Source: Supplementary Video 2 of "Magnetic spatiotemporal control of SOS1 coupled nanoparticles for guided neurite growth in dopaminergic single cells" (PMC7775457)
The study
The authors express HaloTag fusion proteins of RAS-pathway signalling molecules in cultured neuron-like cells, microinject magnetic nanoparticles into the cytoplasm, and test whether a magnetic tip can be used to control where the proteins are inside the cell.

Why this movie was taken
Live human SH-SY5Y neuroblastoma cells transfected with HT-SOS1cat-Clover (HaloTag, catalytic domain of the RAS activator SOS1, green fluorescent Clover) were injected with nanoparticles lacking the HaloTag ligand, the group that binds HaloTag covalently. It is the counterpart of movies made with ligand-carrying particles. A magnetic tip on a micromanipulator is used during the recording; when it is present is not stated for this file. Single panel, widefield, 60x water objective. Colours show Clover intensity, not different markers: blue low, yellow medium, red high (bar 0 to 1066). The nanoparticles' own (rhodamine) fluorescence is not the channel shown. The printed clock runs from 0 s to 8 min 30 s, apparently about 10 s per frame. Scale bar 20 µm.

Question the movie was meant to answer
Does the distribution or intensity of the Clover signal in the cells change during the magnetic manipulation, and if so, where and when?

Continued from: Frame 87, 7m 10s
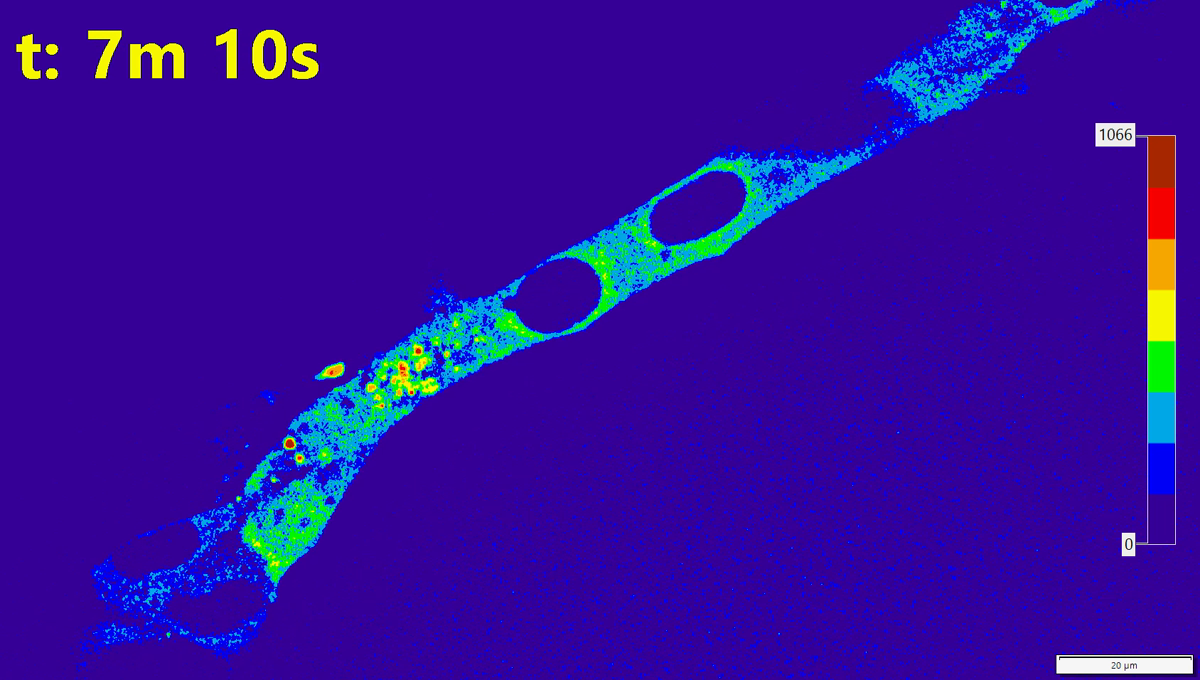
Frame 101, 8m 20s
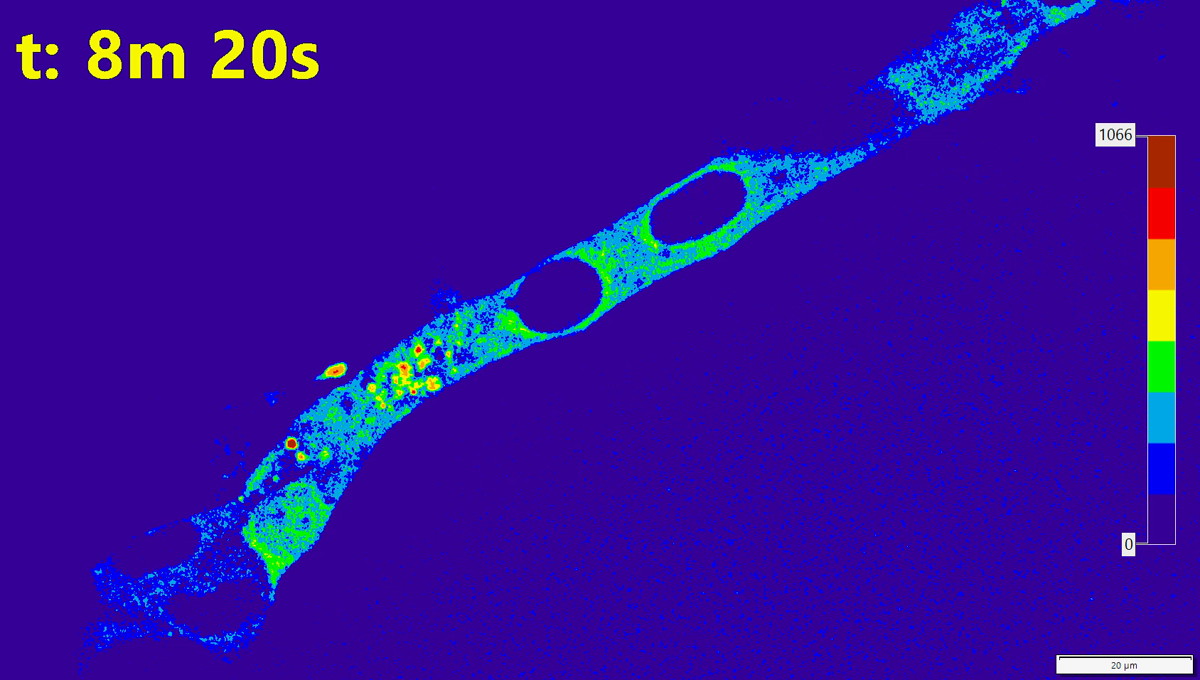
SOS1cat stays a dispersed pool after the tip has gone, with only slight further fading of a few percent in most cells and almost none between the middle nuclei. The companion recording supplies the contrast. Between the middle nuclei, particles relax from a strong pile on the tip-facing flank to a near-to-far ratio of about 1.5 within half a minute. SOS1cat, which never piled up, shows no relaxation and stays at about 1.06. The particles were therefore mobile and responsive, while the protein in the same cytoplasm was indifferent to them.

The lower lobe's border loses most of its remaining brighter specks, leaving the pointed end only modestly bright. The chain does not return fully: its tip-facing edge stays about 0.4 µm from its starting position, so some of the deformation outlasts the pull or reflects spontaneous cell movement.

The puncta shift slightly against one another, and SOS1cat-poor gaps between them and beside the cleft change shape, which fits organelle movement in crowded cytoplasm. The returned speckle outside the cells persists, as expected with no tip to shadow it. Overall, ligand-free particles moved and did not detectably carry this protein.

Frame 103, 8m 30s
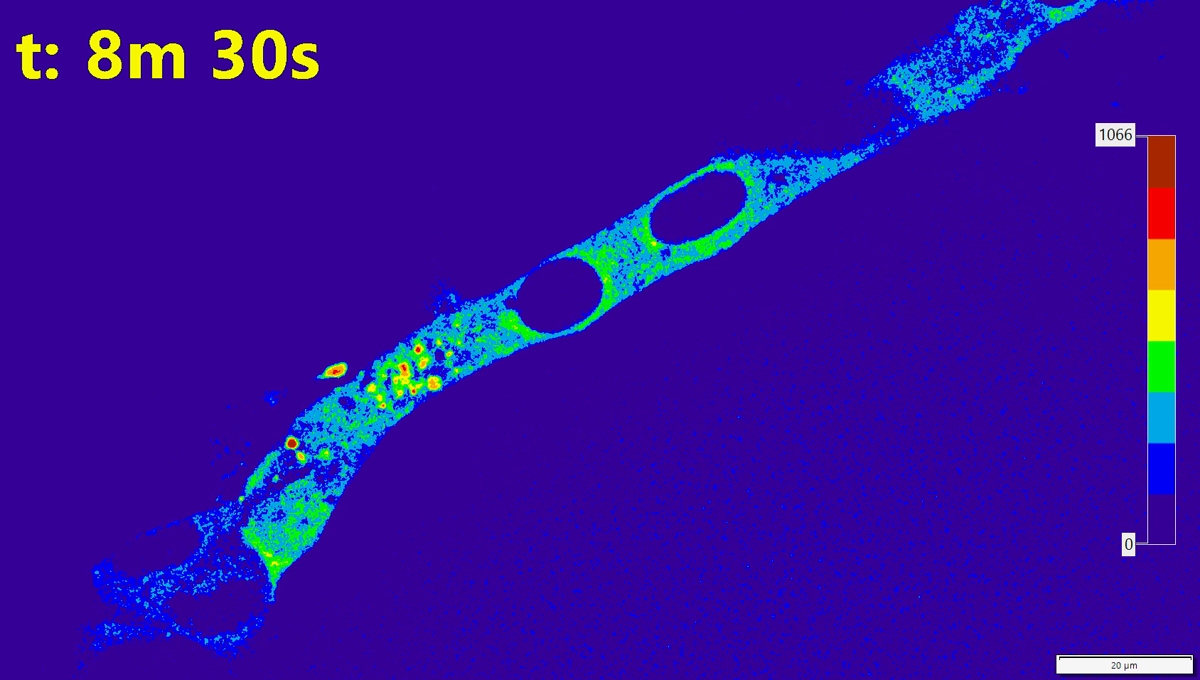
SOS1cat ends the recording as it began, a dispersed pool kept out of the two middle nuclei and present in the two lower ones. Over these last 10 s no cell gains a bright side or a plasma-membrane rim. A few brighter specks at the lower lobe's pointed end are within frame-to-frame flicker.

The cell's interior still rearranges on a small scale. The SOS1cat-poor pocket between the puncta and the lobe looks a little clearer, and the cleft's edge changes shape, probably as organelles or the cell boundary move. The puncta keep their places.

Across 8.5 min, the bright cells lose about 30-37% of their signal, best explained by bleaching, while the tip came, moved closer and left without redistributing SOS1cat. The particles in the same cells did redistribute, so a pull was acting. The result fits the need for a HaloTag bond, but the missing ligand's role rests on comparison with the ligand-carrying cells. In their display (Supplementary Video 6), near-flank SOS1cat rises only slightly relative to the interior and falls back, against a strong particle pile-up. That small effect limits how much this negative result alone can show.

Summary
SOS1cat is the part of SOS1 that makes RAS exchange GDP for GTP, but it lacks most of the full-length protein's membrane targeting. Here it behaves as a dispersed pool without a visible plasma-membrane rim. It stays out of the two middle nuclei, as expected for a fusion of about 120 kDa (PMC6787644), but probably fills two lower nuclei, one of which makes up most of the bright lower lobe. HaloTag should let a ligand-carrying particle hold it; these particles have no ligand. The tip's shadow enters at 1 min 50 s, jumps about 33 µm nearer at 5 min 40 s and is gone by 7 min 10 s. In the companion particle recording (Supplementary Video 4), particles pile up on the tip-facing flank, from an even spread to more than fourfold between the middle nuclei, and relax after withdrawal. SOS1cat in the same cytoplasm keeps a near-to-far ratio of about 1.1. The chain's middle shifts about 0.5 µm toward the tip and partly recoils. The bright cells lose about 30-37% of their signal, most of it in the first 5 min 20 s, with a small extra step at withdrawal.

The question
Intensity changes, but I saw no redistribution of SOS1cat with the magnet (compare 0 s, 1 min 50 s, 5 min 40 s, 7 min and 7 min 10 s). Fading affects the cytoplasm around the middle nuclei, the lower nuclei, the upper cell and the puncta, so bleaching is the likeliest cause. The dim, nearly particle-free neighbours did not fade before 7 min 10 s, so some leakage from injected cells is not excluded. The only local gain, from about 5 min 50 s to 7 min at the lower lobe's border, was 5-7%, faced away from the tip and fell when it left; stray light, thickness or bending explains it better than capture. The descriptive question is answered fairly clearly, and the particle recording shows that the pull was real. Whether the missing ligand is the reason rests on the ligand-carrying cells, where I found only a small near-flank rise in the coarse display. Gains of a few percent could escape detection here.

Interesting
First, neighbouring nuclei differ: the two lower ones contain SOS1cat around nucleolus-like spots, the middle ones exclude it. Recent division, a leaky envelope or cleavage of the fusion could explain this. I am fairly sure of the pattern, because particles outline all four nuclei, but the cause is a guess. A DNA and lamin stain, a western blot for fragments and a comparison with uninjected cells would help.

Second, the cells themselves moved toward the tip by about 0.5 µm, unlike the dim neighbours. Particles pressing on membrane or cytoskeleton probably bend the chain, though spontaneous movement is possible. Repeating this without particles, or with actin disrupted, would test it.

Third, the puncta fade unevenly and hold no extra particles: the cluster loses about a third of its signal, while one punctum near the lobe keeps a top-band core to the end. They may be different bodies, such as fusion-protein aggregates and autofluorescent or autophagic material. Confidence is low; LysoTracker, LC3 or p62 staining and untransfected controls would help.

